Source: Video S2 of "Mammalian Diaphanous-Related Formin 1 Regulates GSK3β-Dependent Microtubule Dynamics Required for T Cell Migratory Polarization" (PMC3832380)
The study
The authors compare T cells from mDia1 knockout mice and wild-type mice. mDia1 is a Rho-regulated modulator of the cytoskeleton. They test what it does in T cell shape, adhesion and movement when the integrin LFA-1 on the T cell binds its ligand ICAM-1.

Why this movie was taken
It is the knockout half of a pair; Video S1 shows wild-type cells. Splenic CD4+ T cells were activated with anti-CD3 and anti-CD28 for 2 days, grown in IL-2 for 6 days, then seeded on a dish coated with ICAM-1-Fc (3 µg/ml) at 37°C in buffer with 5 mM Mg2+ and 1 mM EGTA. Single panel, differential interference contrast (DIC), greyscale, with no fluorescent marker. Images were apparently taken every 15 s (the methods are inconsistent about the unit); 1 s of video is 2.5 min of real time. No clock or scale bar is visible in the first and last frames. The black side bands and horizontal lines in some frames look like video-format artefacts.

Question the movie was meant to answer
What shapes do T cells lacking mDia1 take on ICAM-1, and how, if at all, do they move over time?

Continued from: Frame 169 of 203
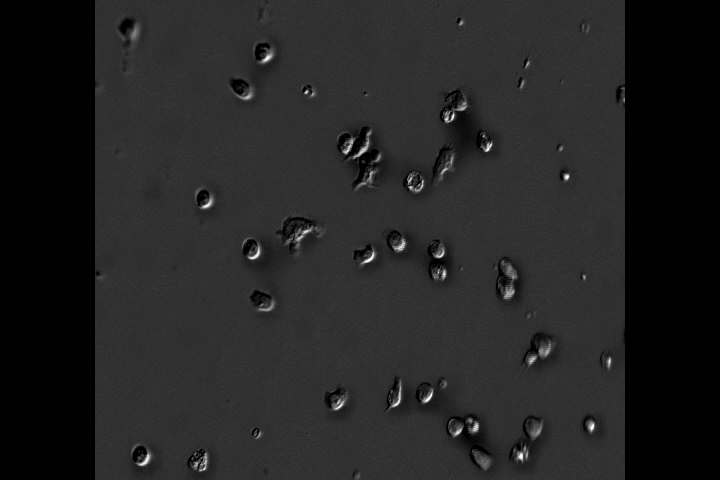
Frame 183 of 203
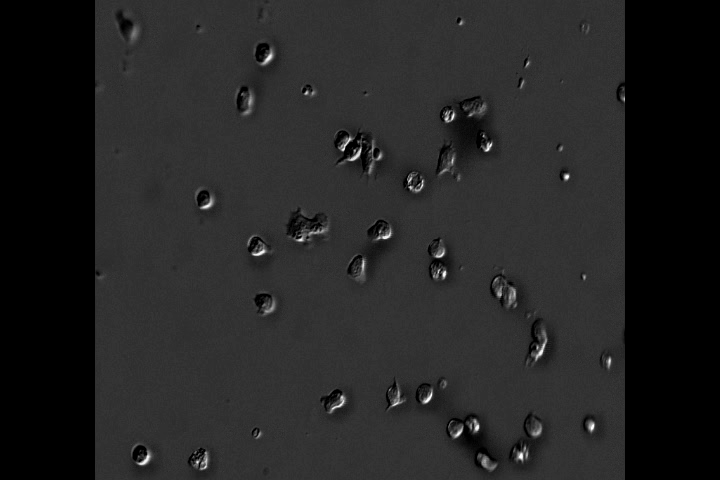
Knockout cells can sustain short steps of travel, but over about 70–85 s the previous burst of movement often stalls or turns. Two separate compact cells near the centre each shift steadily by more than half a body length in different directions, one taking on a wedge shape, so front and rear cooperate for that long. The trio cell that had left its partners barely advances and bends instead, and the joined pair nearly stops while its front swings to a new heading. The broad upper-right cell slides clear of its round partner again, early and steadily.

The spread pair's upper cell moves its thick body toward its formerly held tail, whose point now reaches further out: a reversal, probably using LFA-1 adhesion there as an anchor. The granular cell draws up its lower end, then extends narrowly alongside it. The pair's lower cell absorbs its downward process and broadens into a lobed sheet, again with little travel, while a spindle below adds a third point. Contraction and Arp2/3-driven protrusion probably remain active, without one lasting axis.

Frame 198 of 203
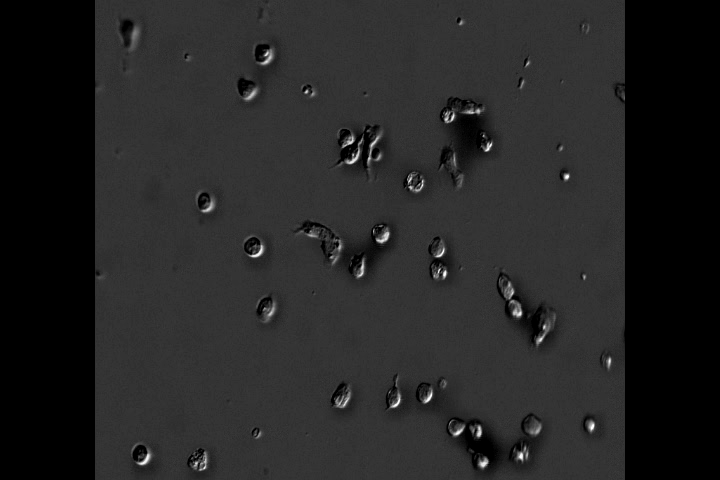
The spread pair's lower cell now turns abundant protrusion into a single axis. Over about 75–90 s, its lobed sheet extends toward the compact central cells, while the opposite side narrows into a spiky tail. By the end it is a curved, front-and-rear cell, but its body has advanced only a fraction of its length and its tail tip still holds, probably through LFA-1. So mDia1 is not needed to polarise, even in the most unstable cell here. The granular cell polarises too, widening its upper end beside the pair's upper cell over a narrow rear that leaves fine threads.

Elsewhere polarity collapses. The central wedge rounds up, a pointed cell left of the pair withdraws its tip, and the bent trio cell gathers into a ball, all consistent with contraction outlasting protrusion. The lower spindle absorbs its third point early, then lengthens one remaining point into a thin spike late, with little travel.

The joined pair from the lower-right cluster resumes travel, moving about a body length behind a broad front. The curved cell and its lower neighbour slide from side by side into a line, mainly early. The ragged cell extends a new process, and the broad upper-right cell begins to reach back over its round partner, continuing its back-and-forth.

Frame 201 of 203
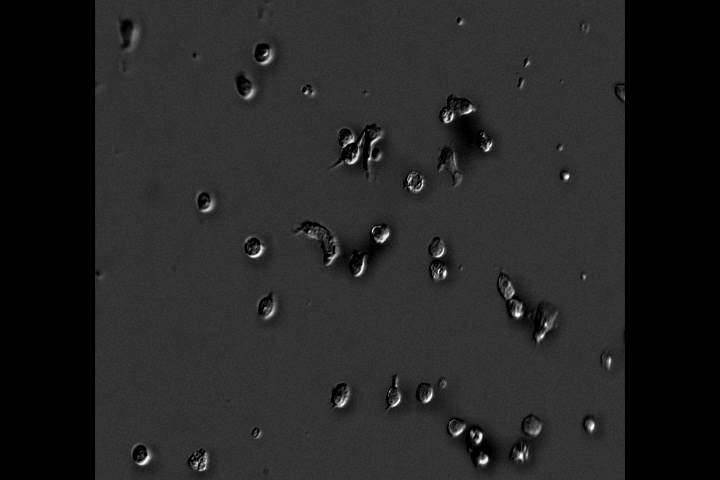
Over about 15 s, the knockout cells reshape their edges while most bodies stay put, so protrusion and contraction remain active without producing travel. The spread pair's lower cell narrows its broad front slightly into a slim crescent with a blunt point, while its spiky tail tip still holds. Its new axis survives, but the flat front is already shrinking, so the polarity I described last time looks less secure.

Small points persist or appear elsewhere: the spindle in the bottom row keeps its thin spike, and the oval cell below and left of the pair sharpens at its upper end. These could be new protrusions or ends held by LFA-1 as the body contracts. The broad upper-right cell pulls in its far end and gathers against its round partner, probably through myosin contraction. Near the movie's end, these cells can clearly polarise, but whether their weak persistence reflects mDia1 loss still requires the wild-type movie.

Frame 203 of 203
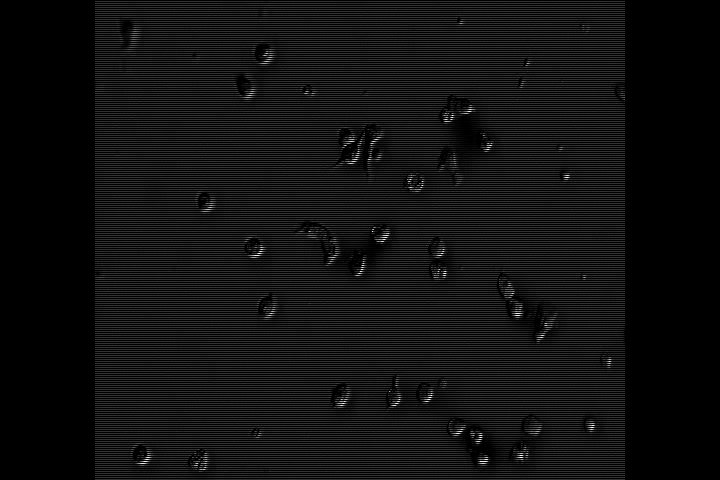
The knockout cells show no clear change of shape or position here, because these last frames span at most about ten seconds and partly repeat one image. The spread pair's lower cell keeps its slim crescent and its spiky tail in place, and the broad upper-right cell stays gathered against its round partner. Thin spikes and margins look fainter, but alternate lines of the image are blanked, so this is not evidence of retraction.

The population therefore ends much as it began, with many compact, round or oval cells and a few stretched or ragged ones. Across the movie, cells lacking mDia1 could protrude, contract, polarise and sometimes release their rears, but most fronts were short-lived and much movement was reversed; the joined pair that crossed about six body lengths is the clearest exception. One possibility is that mDia1's unbranched actin, or its effect on microtubules, normally helps stabilise a single axis. Strong Mg2+-favoured LFA-1 adhesion, or too little external Ca2+ for rear release, could also slow these cells, so wild-type cells in the same buffer are needed to separate the two.

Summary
LFA-1 on these mDia1-deficient T cells can bind ICAM-1 strongly in Mg2+/EGTA. Actin growth, probably Arp2/3-driven, pushes the edge out, and myosin contraction probably pulls the body and rear in. Both activities continued for the whole movie, about 17–20 minutes at roughly 5–6 s per frame, but seldom stayed aligned.

At the start most cells were compact, with a few spread or stretched. By about 5 minutes the long top cell had a broad front and narrow rear, and by about 9–10 minutes it had nearly left the view, its tail releasing late. An elongated cell entered the lower-right cluster at about 6–7 minutes and, with a smaller cell joined behind, travelled about six body lengths in the next 8–10 minutes. The granular cell's tail tip stayed attached until about 10–12 minutes, when its body drained into that tip and reversed direction. The broad upper-right cell repeatedly left and rejoined its round partner. The lower cell of the spread pair went from sheet to spindle, lobed body and crescent, with little net travel.

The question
The movie largely answers it. mDia1-deficient cells take round, oval, pointed, spindle, fan, forked and crescent shapes, and single cells switch among them (frames 1, 53, 103, 150 and 203). They do move, usually by short steps, turns and reversals. Rears often hold, then release late (frames 89–113). Sustained travel is possible but uncommon: the long top cell (frames 35–103) and the joined pair (frames 69–171) show it. So mDia1 is not strictly required to spread, polarise or crawl.

In the paired wild-type movie many cells also stay round or hardly move, but at least two crawl roughly ten body widths in about ten minutes, one behind a broad front with a long trailing tail. Travel looks more persistent there, but one movie of each and a handful of tracked cells cannot establish the size of a difference. Other work found no significant motility defect in mDia1-deficient T cells on ICAM-1 surfaces, but reduced speed and persistence in collagen gels (PMC11486666). The EGTA may slow rear release in both genotypes, since calpain 2 needs external Ca2+ to dismantle rear LFA-1 adhesions in human T cells (PMC2994845).

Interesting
1. A slender or held end can become a front. The granular cell's body flowed into its long-attached tip and spread there (frames 113–131); the triplet cell filled its long point and moved most of a body length into it (frames 13–43); and that cell's compact neighbour later filled its own spike (frames 149–161). LFA-1 adhesion may mark a site for new protrusion. I am confident of these events, not their cause. Imaging LFA-1 and F-actin by TIRF, or releasing adhesion locally, would test it.

2. The broad upper-right cell oscillates about its round partner, separating roughly every 2–4 minutes (near frames 21, 53, 86, 111, 151 and 186). It may be tethered, attracted by contact, or cycling its Rho and Rac activity. The back-and-forth is clear, but the regularity is tentative and comes from one cell. Comparison with isolated cells and Rho biosensors could separate these.

3. Responsiveness differs greatly: the round cell far to the left of the spread pair barely changes throughout, while nearby cells remodel constantly. It may be dying, weakly adherent or low in active LFA-1. The contrast is clear but the cause unknown. Viability dye, interference reflection and active-LFA-1 staining would test it.

